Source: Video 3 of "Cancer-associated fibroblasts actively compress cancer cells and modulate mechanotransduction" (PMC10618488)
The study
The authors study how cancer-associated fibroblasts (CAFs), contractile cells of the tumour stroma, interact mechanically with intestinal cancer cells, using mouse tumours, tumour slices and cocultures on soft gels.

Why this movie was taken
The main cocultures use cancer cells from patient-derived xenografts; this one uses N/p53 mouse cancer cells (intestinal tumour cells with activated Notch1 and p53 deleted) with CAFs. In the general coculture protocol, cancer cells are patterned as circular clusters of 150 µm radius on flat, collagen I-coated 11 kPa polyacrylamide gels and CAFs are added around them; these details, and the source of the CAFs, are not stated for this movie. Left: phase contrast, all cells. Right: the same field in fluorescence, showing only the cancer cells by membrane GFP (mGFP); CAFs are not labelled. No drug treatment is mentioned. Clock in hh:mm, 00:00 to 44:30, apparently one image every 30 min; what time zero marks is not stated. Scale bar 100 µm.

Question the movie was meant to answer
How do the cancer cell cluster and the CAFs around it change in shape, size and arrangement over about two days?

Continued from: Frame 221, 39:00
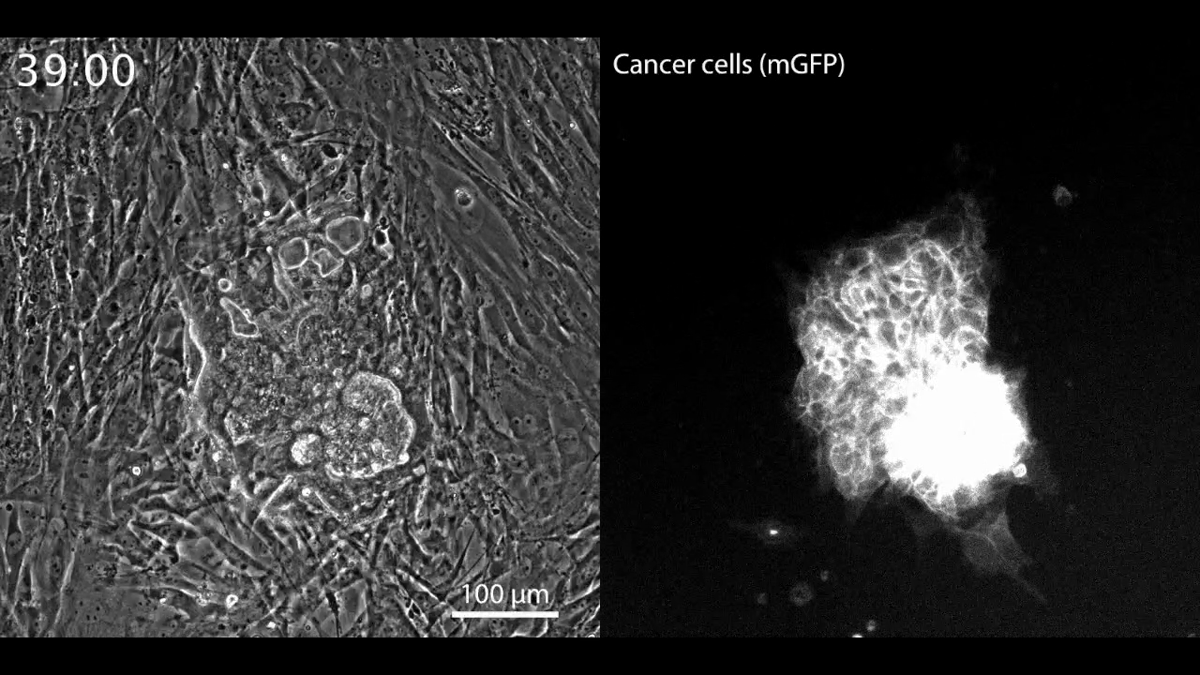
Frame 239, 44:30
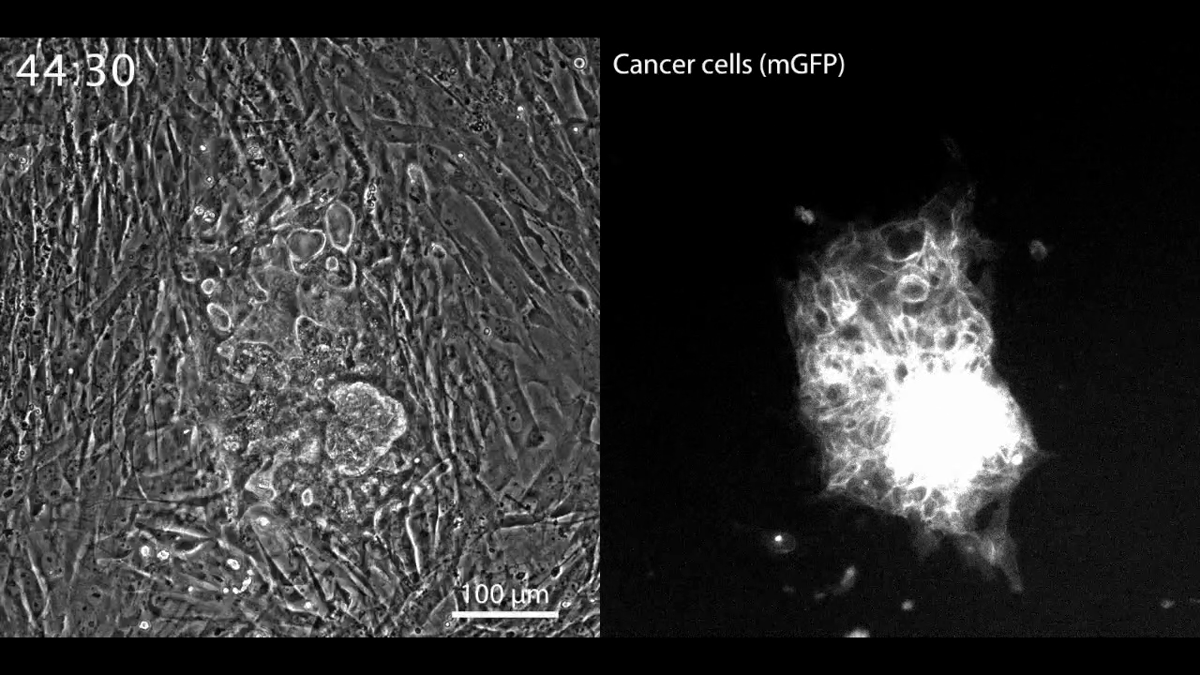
The cancer cells settle into a lasting two-part arrangement. Fusing or retracting lobes turn the mound into one rounded refractile body about 75–80 µm wide by 44:30, as expected for a cohesive aggregate under its own surface tension. The mGFP-saturated mass around it stays near 115–120 µm, so the steep part rounds up while dense cells remain around its base. Cells above it stretch radially toward it around 41:00–41:30, then the upper sheet dims and its outlines spread, probably by thinning. The left margin's phase ridge is gone by about 42:30, so any thickening there was temporary.

The outline barely changes: its footprint rises only about 3% and its width stays near 225 µm, so the sheet rearranges without clearly respreading. The lower notch fills with cells, and the reattached tail persists, so adhesion and spreading roughly balance CAF and cancer-cell tension. CAFs still flank the cluster in parallel files, with little tangential order above and below it.

Near the top, an mGFP-poor space with a bright membrane rim matches a smooth phase compartment, favouring a lumen, although a large vacuole remains possible.

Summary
Cohesive, Notch1-activated, p53-null cancer cells share their substrate with contractile CAFs. Cluster shape depends on how tension from the CAFs, and probably from the cancer cells, balances adhesion and spreading.

At 00:00 CAFs already encircle a fairly flat cluster about 350 µm wide, which does not shrink by 05:30. It then compacts gradually, fastest between 16:00 and 23:00, reaching about 260 µm. mGFP intensifies as cells crowd and probably pile up, while anchored corners sharpen and a few cells are left outside. From about 20:00 the ring's inner edge lies inside the cancer-cell outline, so CAFs are probably closing over the outer cells.

From 23:00 to 33:00 the refractile, sharply textured region retreats to the lower right, where a dense mound rises with a steep edge beside a thinner attached sheet. The outline stops shrinking from about 29:00 at roughly half its starting area and 225 µm wide, and stays there. The mound rounds up into a refractile body of 75–80 µm by 44:30. CAFs then flank the cluster in parallel files and are no longer tangential above and below it. The outcome is a bud-like mound with much of the sheet still adherent.

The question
The movie answers the descriptive question clearly and the causal one only partly. The cluster's footprint falls from about 97,000 to 50,000 µm² and its width by about a third, mostly between 05:30 and 23:00; it then changes from a broad sheet to a mound plus sheet (compare 00:00, 23:00, 33:00 and 44:30). CAFs change from a tangential border (00:00), through broader concentric bands (11:00, 23:00), to parallel files (33:00, 44:30). This fits CAFs squeezing the cancer cells into a third dimension, but height is inferred from phase edges and saturated mGFP, and CAF overlap from phase texture. This movie alone cannot separate CAF force from the cancer cells' own contraction. The study's related cocultures favour a CAF contribution: a labelled CAF ring closes on top of the cluster as a bud forms, contractility inhibitors abolish traction and relax the ring, and clusters with fibronectin-depleted CAFs are not compressed. Those movies use other cultures, so they support the reading without proving it here.

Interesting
First, the mound's edge and the cluster's outline behave differently: the refractile region shrinks from about 70% of the mGFP area at 23:00 to 40% at 29:00, while many cancer cells remain outside it. CAFs may cover those cells; in capsules, compressive stress makes fibroblasts spread over cancer cells (PMC10869726). Sure of the separation, moderately sure of overlap. Labelled CAFs with confocal height would test it.

Second, the mound forms off-centre, near the early dense lower and right regions, and CAFs align with the cluster's long axis as compaction stops. Local crowding, uneven CAF tension or weak adhesion could choose the site, and sideways confinement may replace ring-like squeezing. Sure of the asymmetry and alignment, unsure of their causes; traction maps, laser cuts of ring or files, and repeated clusters would help.

Third, smooth-bordered compartments are visible near the top by 29:00 and enlarge to 30–35 µm by 39:00, one with an mGFP-bright rim by 44:30. They could be fluid-filled lumens, suggesting retained epithelial polarity, or vacuoles or swollen cells. Moderately to weakly sure of lumens; apical and junction markers, dye exclusion and secretion blockers would distinguish them.

